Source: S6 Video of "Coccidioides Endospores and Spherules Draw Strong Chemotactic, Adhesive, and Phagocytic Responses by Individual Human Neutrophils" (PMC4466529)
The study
The authors use micropipettes to set up one-on-one encounters between initially quiescent, non-adherent human neutrophils (PMNs) and particles of the fungus Coccidioides posadasii (small endospores or large spherules), and examine chemotaxis, adhesion and phagocytosis separately.

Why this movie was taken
It extends the single-cell contact tests to several cells meeting one target. Using micropipettes, three neutrophils are brought one after another to the same mature spherule. The spherule is the large round object; a neutrophil is the small cell at the pipette tip in the first frame. Spherules for single-cell experiments were inactivated with thimerosal. Contact experiments were generally done in buffer with 10% heat-treated autologous serum; the serum is not stated for this movie. Transmitted-light video, 63x objective, room temperature, no fluorescent markers, single panel. Scale bar 10 µm. The experiment took about 14 min; playback is about 90 times real speed. No clock is printed.

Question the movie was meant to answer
How do individual neutrophils behave when several are placed against one spherule much larger than themselves, and does their shape or that of the group change over time?

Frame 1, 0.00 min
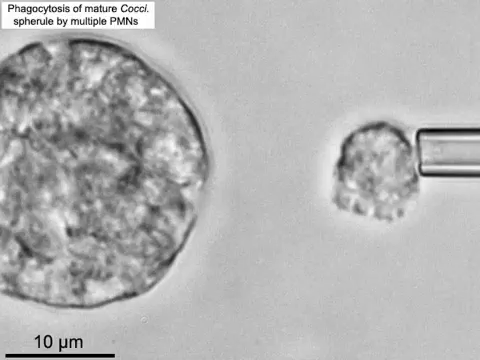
This is an encounter between an innate immune cell and a target too large for it to swallow. The *Coccidioides* spherule, about 24 µm across and partly out of view, has a continuous wall with a few small notches around coarse, densely packed contents, consistent with a mature parasitic form; thimerosal has probably inactivated it, so any movement should come from the neutrophils. The neutrophil is only about 8 µm wide. In other work, neutrophils sense complement fragments such as C5a diffusing from serum-exposed fungi, then bind antibody or complement fragments on the wall. On yeast-wall particles, serum heated to 52°C or more supports no chemotaxis and deposits almost no C3b, but still deposits IgG (PMC3551912), so which cues are available here depends on the unstated serum. Actin then drives a phagocytic cup over the target, drawing mainly on surface membrane folds, which may roughly double the cell's apparent area (PMC6471475). That is far short of this spherule's roughly 1,800 µm², so one cell should spread without closing a cup. Placing three cells in turn asks whether each still commits to spreading, and what they do together.

At present nothing has touched: the first neutrophil sits at the pipette about 12 µm from the wall. It is not fully at rest, since its upper contour is rounded but its lower side is lumpy and ruffled. That suggests actin-driven protrusion, possibly an early chemotactic response, though one frame cannot establish its cause or direction.

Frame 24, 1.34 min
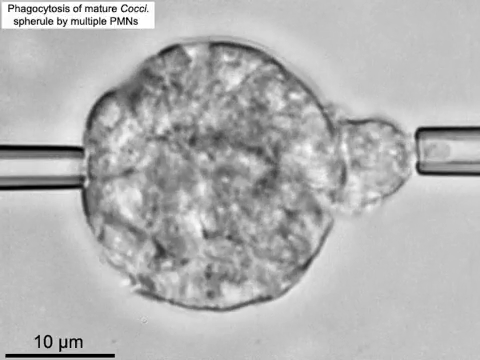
The first neutrophil has committed to the spherule, moving from handling to adhesion and early spreading. As the pipette-held spherule was brought nearer, a corner already present on the cell's ruffled lower side swung round to point at it, then the cell rounded up just before contact. That fits chemotaxis, but a wandering ruffle could do the same over so short an approach. The two were touching within about half a minute. Lacy protrusions then spread from the near face over the next 20 seconds, and that face flattened against the wall. By now the contact is about 10 µm wide, with thin margins overlapping the wall beyond the rounded body. A faint tongue in the mouth of the cell's own pipette suggests it is still lightly held, so its adhesion has not yet been tested alone.

Receptor engagement is probably driving actin polymerization at the contact edge, like the start of a phagocytic cup, while the rear cortex keeps the body round.

With the whole spherule in view, its far side has a shoulder and a shallow dent, and that shape preceded contact.

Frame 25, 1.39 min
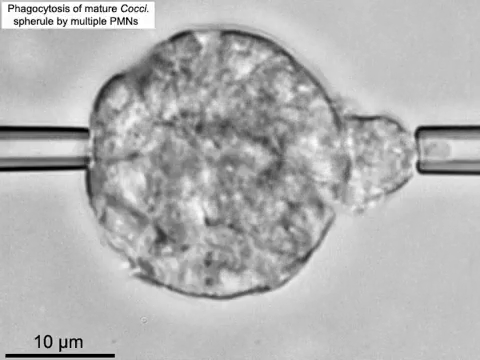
The first neutrophil's new attachment holds as the spherule is repositioned, but about 3 seconds is too short to show clear further spreading. The micropipette carries its side of the spherule sideways by about 1.5 µm, while the wall beside the neutrophil shifts only slightly. The fungal particle therefore pivots by a few degrees around the cell contact. Its outline and internal pattern turn together, so this is handling rather than fungal activity.

The contact stays about as broad as before, with no visible peeling at its margins. That supports adhesion over passive touching, probably through receptors engaged on the wall and linked to cortical actin, although the pipette behind the cell may also help keep it in place.

The spherule also advances roughly half a micrometre toward the cell, almost closing the gap to that pipette. The body looks slightly shorter and more tapered, which is probably mostly passive compression and should not be read as cup growth.

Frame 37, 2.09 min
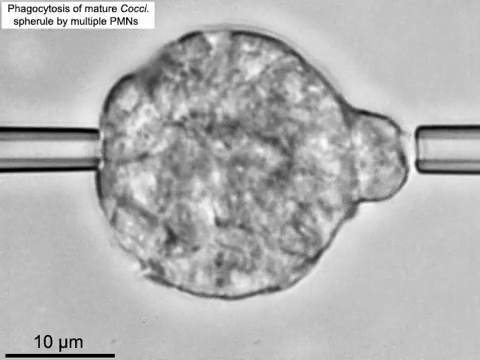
The first neutrophil now pulls itself onto the spherule: its rear withdraws about 1.5 µm toward the wall, leaving a lower, smoother cap. This shortening is probably active, because over about 20 seconds the cell opens a gap of roughly 1 µm from its stationary pipette while the spherule also stays still; the spherule is advanced again only near the end. A faint tongue inside that pipette shrinks and disappears as the rear retreats, as if the cell draws itself out of a light hold, though slackened suction could help.

The lumpy junctions beside the wall become smooth shoulders, with a thin lip along the lower side, yet the contact in this plane remains about 10 µm wide. Volume lost from the profile has therefore probably moved into spreading above and below the focal plane. Actin growth at the adherent rim, with cortical tension drawing in the rear, would explain this, much as in a phagocytic cup. The spherule's contents keep their pattern, so it appears passive.

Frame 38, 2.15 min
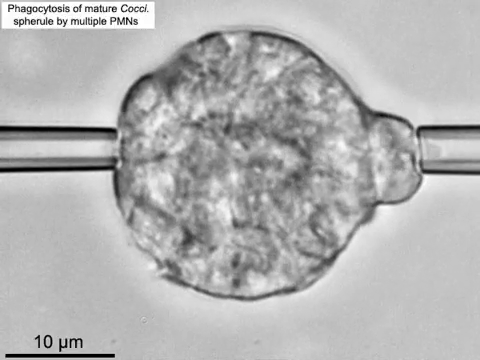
Over these roughly 3.5 seconds the first neutrophil is mainly being handled. The micropipette pushes the spherule about 1.5 µm toward the other pipette, and the adherent cell travels with it until its rear meets the stationary tip. The fungal wall and contents move together without obvious rotation.

The neutrophil's rounded rear flattens across the pipette mouth and bulges past its lower rim, shortening the body by about 0.7 µm along the pushing axis. This fits passive deformation of a soft, cortex-bounded cell, unlike the earlier retreat, when the cell withdrew from a stationary pipette. A faint tongue about 2 µm long also appears inside the tip, so gentle suction has probably drawn in some of the rear, perhaps to hold the pair from the cell side.

The contact remains about as broad, with its shoulders still against the wall. Adhesion therefore survives the push, but no further cup growth is evident, and compression cannot test how strong the bond is.

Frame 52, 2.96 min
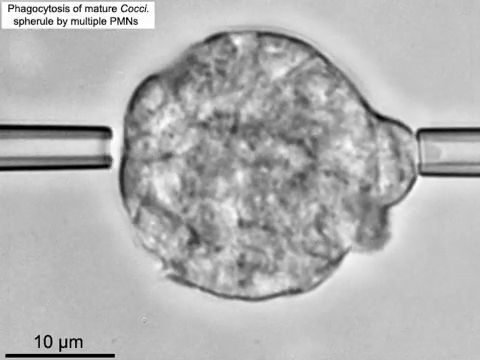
The first neutrophil resumes active spreading, unevenly. From a small dark swelling already beside its lower shoulder, easily missed in my last note, it extends a lobe that grows steadily over about 40 seconds to roughly 4 µm along the wall. The lobe is blurred and lacks the body's visible granularity, as expected of an actin-rich protrusion that excludes organelles and lies partly outside the focal plane. The upper margin sends out no such lobe but flattens into a smooth slope, while the body loses nearly 1 µm of height and its bulge past the pipette rim disappears. The cell is probably redistributing volume and membrane into a lopsided phagocytic cup, perhaps following local differences in ligand or wall curvature.

Near the end, the other micropipette lets go of the spherule and a gap opens. The particle stays with the neutrophil, whose rear tongue remains in its own pipette, so adhesion now appears to hold the pair, although nothing pulls hard on the bond.

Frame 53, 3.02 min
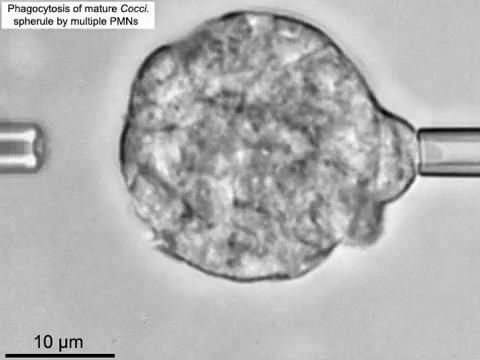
The neutrophil is now the spherule's only visible support, and its adhesion holds. As the other micropipette backs away by about 6 µm, the freed fungal particle swings by roughly 6-7° around the cell. Its far side moves nearly 3 µm, the wall at the contact barely shifts, and outline and internal pattern turn together, so this is rigid motion, not fungal activity.

The neutrophil acts as a soft hinge. Its rear stays on its own pipette while its body tilts, its upper flank draws out into a straighter slope, and its lower lobe rides with the wall, keeping its length of about 4 µm. Such motion fits receptors gripping the wall and coupled to a deformable actin cortex. Fluid drag from the departing pipette, or release of stored strain, probably caused the swing; active pulling by the cell cannot be excluded, but about 3.5 seconds shows no clear new spreading. The bond now bears a real, though probably weak, load.

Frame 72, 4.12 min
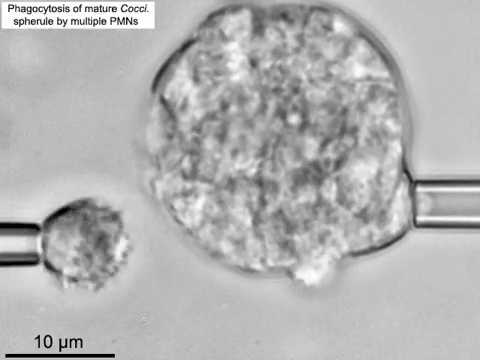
The first neutrophil keeps spreading while the spherule rolls steadily around it. Its pipette is shifted by nearly 5 µm in steps, but the rolling does not stop between steps: the spherule and its contents turn by roughly 20-30° in all, and still at nearly 20° per minute once the pipette is stationary. The sideways travel this produces is mostly swing, not approach, since the spherule's centre comes only about 0.2 µm nearer the still pipette. Slow flow, relaxing strain or uneven pulling by the cell could turn the particle; this movie does not separate them. Either way, the adherent cell yields as a soft hinge without letting go.

Overall, the cell loses about 1 µm of height, most of it early. Its lower flank fills in behind the lobe as a smooth slope, and the lobe lies about 2-3 µm farther along the wall than rolling alone would place it. Actin growth at the rim plus cortical tension in the body would do this. The lobe's changed contrast probably reflects focus or roll.

A second neutrophil is brought in, about 4 µm from the wall. Its spherule-facing side is rough and its pipette side smooth, suggesting ruffling biased toward the target before contact, possibly chemotactic. Suction also smooths a held side, so the bias is not proof. The cue could be complement fragments or signals from the first cell; this movie cannot tell which.

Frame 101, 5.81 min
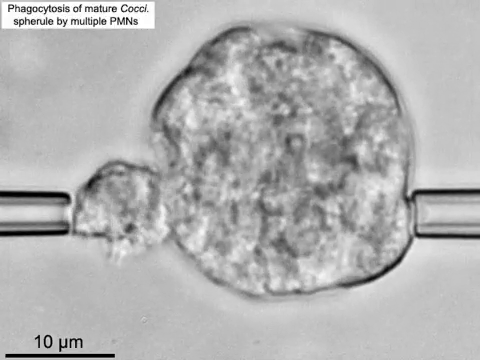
The second neutrophil now adheres and begins to spread, while the first flattens almost into the spherule's outline. Its pipette carries the second cell to the wall by about 4.3 minutes, but a thin gap remains visible until about 5 minutes. That gap closes by about 5.4 minutes as the rounded front becomes a contact roughly 6 µm wide. Pipette pressure may help, but the cell also becomes polarized: its lower rear straightens and draws in, while short, changing spikes and ruffles appear lower down, nearer the wall. Receptor-triggered actin assembly at the front, with cortical contraction behind, would explain this. So a second cell still commits to an already occupied target.

The first neutrophil's lobe shrinks from view by about 5 minutes, leaving a smooth lower contour, and its concave upper slope straightens. The lobe has probably flattened against the wall as membrane spread, although out-of-plane roll or focus change could hide it. The spherule's roll about this cell continues until the second cell is brought up, then stops and reverses by about 5°. Its centre stays the same distance from the first cell's pipette throughout, so the adherent layer shears without detaching or stretching.

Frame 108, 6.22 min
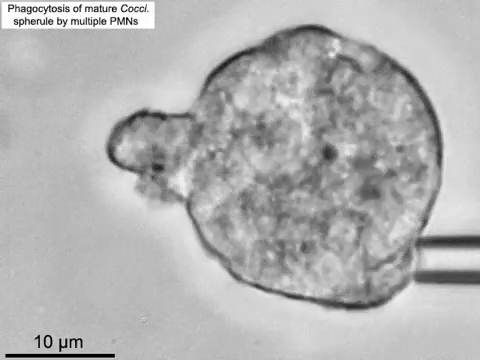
The second neutrophil now holds the spherule without help. Its pipette withdraws early on, and the cell neither detaches nor stretches out, so contact no longer depends on pushing. The spherule's internal pattern and the second cell then swing together by roughly 20° about the site where the first neutrophil sits at the other pipette. The first cell is again a deformable, adherent hinge. Flow from the leaving pipette or released strain probably drives the swing; the remaining pipette is repositioned only afterwards.

Freed from the pipette, the second neutrophil's flattened rear rounds into a smooth cap. Its spiky lower ruffles give way to a discrete lobe, about 3 µm across, tucked between body and wall. Actin assembly beside the contact, with a tense, contractile rear, would explain this polarity and resembles the first cell's earlier lopsided cup. The lobe does not clearly advance along the wall.

A focus change at the end sharpens outlines, so the narrower body may not be real, but it reveals a curved boundary near the remaining pipette, probably the flattened first neutrophil.

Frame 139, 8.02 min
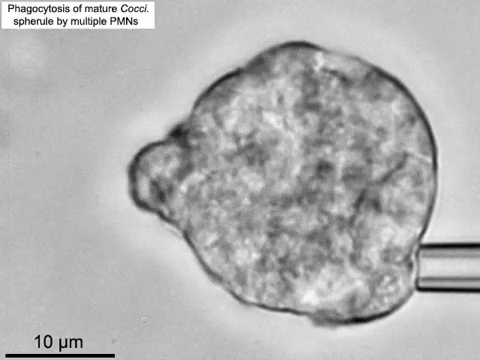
The second neutrophil now pulls itself down onto the spherule. Its tip draws steadily toward the wall, lowering the free body by about 2.5 µm in under two minutes with no pipette behind it, so compression cannot explain this shortening. The lower lobe turns ragged and shrinks; by about 7 minutes the contour there is a smooth slope carrying only a pale bleb, which fades by about 7.8 minutes. As the lobe gives way, a dark swelling appears at the opposite shoulder and persists as a small collar against the wall. Actin-driven protrusion probably shifts around the contact rim while cortical tension draws in the rear, building the cup unevenly, as in the first cell.

The spherule turns slowly by about 5° with its contents. An oblique boundary across it becomes clearer but turns with those contents, so it is probably internal to the fungus.

A small lip also emerges on the lower contour, close to where the first neutrophil's lobe had flattened. It is probably that cell's margin, which would then reach from the remaining pipette over some 12-13 µm of wall as a thin sheet. Better focus may be revealing earlier spreading, since the lip barely advances.

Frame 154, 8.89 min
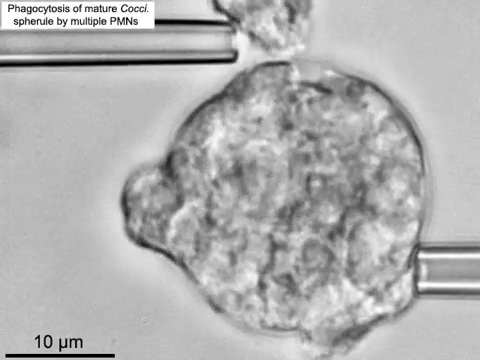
A third neutrophil now meets a spherule that already carries two spreading cells. Its visible outline is ragged around much of the body, suggesting actin-driven ruffling before contact. Chemoattractant or handling could cause this, and no target-facing bias is clear. A bright gap of about 1 µm still seems to separate it from the wall, so adhesion is not established.

Until about 8.6 minutes, the second neutrophil barely changes: its cap and shoulder collar persist, so its earlier rapid shortening has slowed. Along the lower contour, the small lip thickens slightly, then appears by 8.7 minutes as a ragged lobe about 2-3 µm high. Its base runs toward the remaining pipette, supporting the idea that it belongs to the first neutrophil, probably an actin-rich ruffle at its spreading margin. A focus change coincides with the jump, so much of the lobe may have been there already.

From about 8.6 minutes the spherule and second cell swing together by roughly 8° around the first neutrophil. More than half of this precedes the third cell's appearance in view, so flow from its approaching pipette or other handling is likely; both attachments hold.

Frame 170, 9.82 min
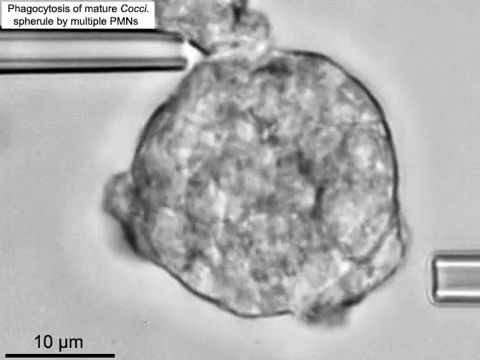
The third neutrophil now adheres and becomes the spherule's tether. Its bright gap to the wall closes by about 9.35 minutes. A rounded lobe then swells beside the contact, which reaches roughly 5-6 µm across, probably through receptor-triggered actin assembly, though pressing may help. Its pipette-side flank becomes straight and sharp, as if under tension. Near the end this cell's pipette is drawn away by about 4.5 µm. The spherule follows by 2-3 µm, turns by about 10°, and the first neutrophil comes off its own, still nearly stationary pipette. A bond well under a minute past full contact therefore already transmits pulling force.

The first neutrophil stays on the wall as a thin cap. A curved line beneath it continues the spherule's outline, as the fungal wall would if seen under a flattened cell. Its ragged lobe smooths and shrinks, suggesting ruffle turnover.

The second neutrophil protrudes less, but its collar shifts over the spherule and its cap blurs, so out-of-plane roll could explain much of this apparent flattening.

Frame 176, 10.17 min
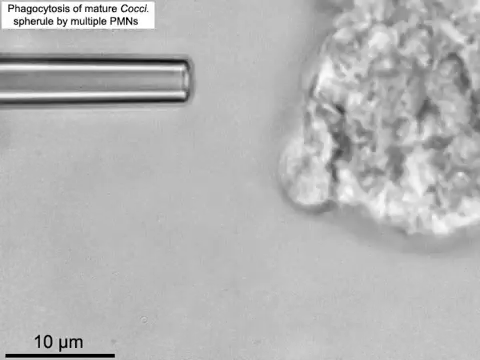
The three-cell experiment passes from handling to release. For the first 14 seconds the third neutrophil remains the tether: the spherule and the other two cells turn together by about 8° around it, then by roughly as much again in 3.5 seconds. The second neutrophil's bump and the first cell's ragged lobe keep their places on the wall, so this is the particle swinging on a soft adherent cell, not cells migrating over it.

The pipette then stands empty, with no cell or tongue at its tip, and the spherule lies more than 10 µm away. So fast a jump fits pressure or flow from the pipette, not neutrophil motility. The third cell probably left with the spherule, but its contact is now out of view.

A rounded body, probably the second neutrophil, stays attached through this disturbance. It stands about 4-5 µm off the wall, supporting roll rather than true flattening as the reason it recently looked thinner. The coarser spherule texture reflects lost focus, so no new spreading can be judged.

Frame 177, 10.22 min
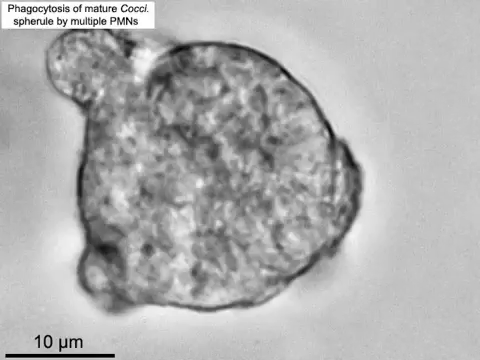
All three neutrophils remain bound to the spherule now that no pipette is visible, so adhesion keeps the group together through an abrupt release. Only about 3 seconds have passed, so the new view and better focus reveal existing shapes rather than new spreading.

The cells keep the same order and similar spacing around the particle as before the jump, turned further in the same sense, so each can be named with fair confidence. The third neutrophil is the granular, rounded body about 7 µm wide, joined to the spherule by a broad base with a bright cleft on one side. The second is the smaller lobe about a quarter-turn away. The first forms a cap across the particle, about 11 µm long but only 2-3 µm thick, with the spherule wall visible beneath it and a dark ruffle still at its lower margin.

The profiles therefore follow order of arrival, from the flat, longest-attached cell to the rounded newcomer. That fits progressive spreading, with actin pushing the rim and cortical tension lowering the body, although one plane cannot rank the cells' contact areas.

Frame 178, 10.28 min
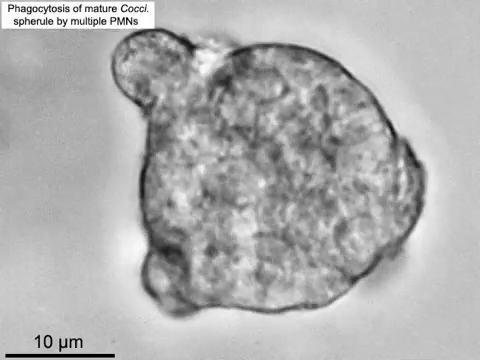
The three-cell group shows no resolvable spreading in these roughly 3.5 seconds. Spherule and neutrophils shift together by almost 6 µm, with only about a degree of turn. The rounded cell, the flat cap and the small lobe keep their spacing, and the spherule's internal pattern travels with them. So fast and uniform a displacement fits drift or stage repositioning, not neutrophil crawling. It is consistent with continued adhesion, but does not test bond strength.

The rounded neutrophil, now fully in view, is still about 7 µm wide, with a smooth outer contour and a darker fold beside the cleft. That fits a tense cortex over a broad adherent base. At the cleft, the spherule's edge seems to curve inward beneath this cell, so part of the straight flank could be spread neutrophil rather than bare wall. Streaks between cap and wall look brighter, but a slight focus change could explain this without new membrane movement.

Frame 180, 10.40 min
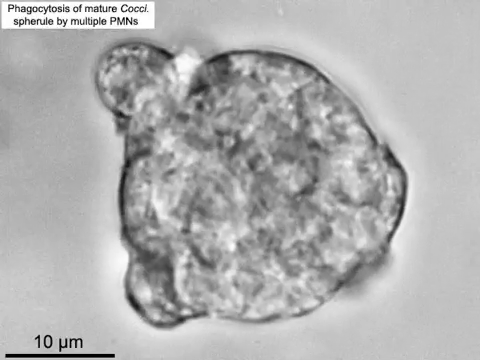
The group of cells stays bound, but these 7 seconds mainly give a different optical section. The internal texture changes abruptly in the first half and then holds, while the particle and attached cells drift together by nearly 2 µm. That points to a focus change, perhaps with slight out-of-plane roll, rather than fungal activity or a sudden neutrophil response.

The new plane shows more of the cells' anatomy. A dark line now curves inward from the straight flank, as the spherule wall would if it continued beneath the rounded third neutrophil. Between that line and the body lies only a narrow strip, perhaps 1-2 µm, that could be the cell's adherent skirt; the roughly 8 µm of flank beyond it is probably exposed wall. A small dark tuft at the junction may be an actin-rich ruffle.

The smaller lobe, roughly 4-5 by 6-7 µm, now shows a cell-like body, as expected if it is the second neutrophil, though its apparent enlargement could be focus. The first neutrophil's flat cap keeps its low profile, and its streaks fade, so they were not reliable evidence of membrane movement.

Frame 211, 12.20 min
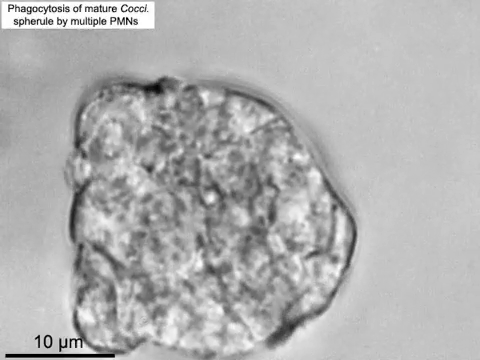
The third neutrophil now commits to spreading: its rounded body collapses into the spherule's outline. Within about 35 seconds the cleft beside it becomes shallow, and over the next minute the body goes from standing nearly 3 µm proud of the flank to almost flush, with a dark ruffle on the shoulder. No pipette is visible, so this is probably active, with actin pushing the contact rim outward while cortical tension lowers the body. Its basal tuft swells into a lobe, then thins to a faint bleb, fitting ruffle turnover.

The second neutrophil's notch fills in. Dark wall lines curve beneath it and the third cell, while the exposed wall between them shortens from roughly 8 to 5 µm. Much of this comes early and from the second cell's side, by about 11 minutes, though focus may contribute; the third cell's margin then creeps inward by about 1 µm.

The first neutrophil's cap throws out a thin, changing veil at its lower margin and seems to advance about 2 µm, though focus may contribute. The three profiles merge into a smoother outline, but each cell appears to spread from its own contact, and coverage cannot be judged in one plane.

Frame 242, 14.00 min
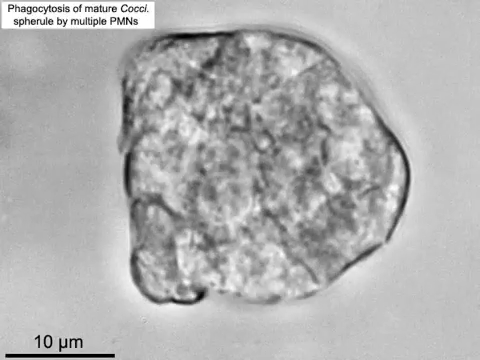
The three neutrophils pass from rapid lowering to slow consolidation, ending as low caps on a spherule that keeps its size. The third cell loses the ruffle on its shoulder by about 12.8 minutes and leaves a smooth contour, while a small lip marks its margin on the flank. The exposed wall between it and the second cell narrows from about 5 to 4 µm. All of this comes from the third cell's side, at roughly 0.5 µm per minute, probably by actin-driven creep; the second cell's margin stays put. The first neutrophil's veil folds down by about 13.1 minutes into a nearly straight edge, though a small step remains. The second cell keeps a rounded lower body and ends with a curled, dark lip 2-3 µm long, probably a ruffle.

A focus change around 12.8 minutes makes the second cell's side notch unreliable.

Roughly 10 µm of lower contour, and a longer arc between the first and third cells, still show no resolvable cell layer. The cells have spread individually and together masked part of the wall, but complete enclosure is not shown. Limited membrane could stall them: if surface folds roughly double each cell's apparent area, three cells would have some 1,200 µm² for both their free and adherent faces, against about 1,800 µm² of wall.

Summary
Neutrophils meet a target too large for one to engulf. In other work, receptors binding opsonized or fungal ligands trigger actin assembly at the contact rim, and active protrusion rather than passive adhesion drives the spreading (PMC9455874), while rising cortical tension brings cell body and target together (PMC3029235). The shape changes here fit that machinery, though no molecules are visible.

The first neutrophil adheres by 1.34 min, retracts its rear by 2.09, extends a side lobe by 2.96 and flattens through 4.12-5.81 while the spherule rolls around it. The second closes its gap between about 5.0 and 5.4 min, holds without its pipette by 6.22 and lowers its free body about 2.5 µm by 8.02. The third is attached by about 9.35 min and soon pulls the particle off the first cell's pipette. The spherule leaves its last pipette around 10.17. Despite the jump, the cells keep their order and spacing: at 10.22 the flat cap is the first cell, the smaller lobe the second and the rounded body the third. The third collapses almost flush by 12.20. By 14.00, low caps mask part of the visible wall. The spherule appears passive throughout.

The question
The movie answers this partly. Each of the three neutrophils adheres to the oversized spherule, then spreads and flattens (2.96-5.81 for the first, 6.22-8.02 for the second, 10.22-12.20 for the third). Earlier cells therefore do not prevent a newcomer from attaching or spreading. The group changes from protruding bodies to a compact profile with low caps at 14.00, and the margins of the second and third cells approach each other. Shared or complete enclosure is not shown: stretches of lower wall and of the arc between the first and third cells have no resolvable cell layer, and only one plane is visible. One spherule and repeated handling prevent conclusions about cooperation or typical timing.

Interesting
1. The first two cells protrude unevenly around the contact (2.96, 6.22), and the second cell's protrusion seems to shift sides by 8.02. Local ligand density, wall curvature or fluctuating actin could explain this. Confidence is moderate, because roll and focus interfere. Three-dimensional actin imaging on uniformly coated beads would test it.

2. The bare flank between the second and third cells narrows from about 8 to 4 µm, then a gap remains (10.40-14.00). After about 11 min the second cell's margin stays still while the third's creeps on by about 1.6 µm. The older cell may have run short of membrane, neighbours might inhibit each other, or closure may just be slow. Confidence in the late creep is moderate to high, in the early step moderate because focus changed; the cause is unknown. Membrane-labelled cells, longer imaging and varied cell number or target size would separate these.

3. The neutrophils here are ruffled before contact (0.00, 4.12, 8.89), whereas in the companion single-cell movie with heat-treated serum the neutrophil stays a smooth sphere before contact. Active complement releasing chemoattractant, signals from cells already attached, or handling could explain the difference; attached cells cannot explain the first. Confidence in the contrast is high but it rests on one movie each, and the serum here is not stated. Repeating the sequence in heat-treated and untreated serum, with a C5a-receptor blocker, would test it.

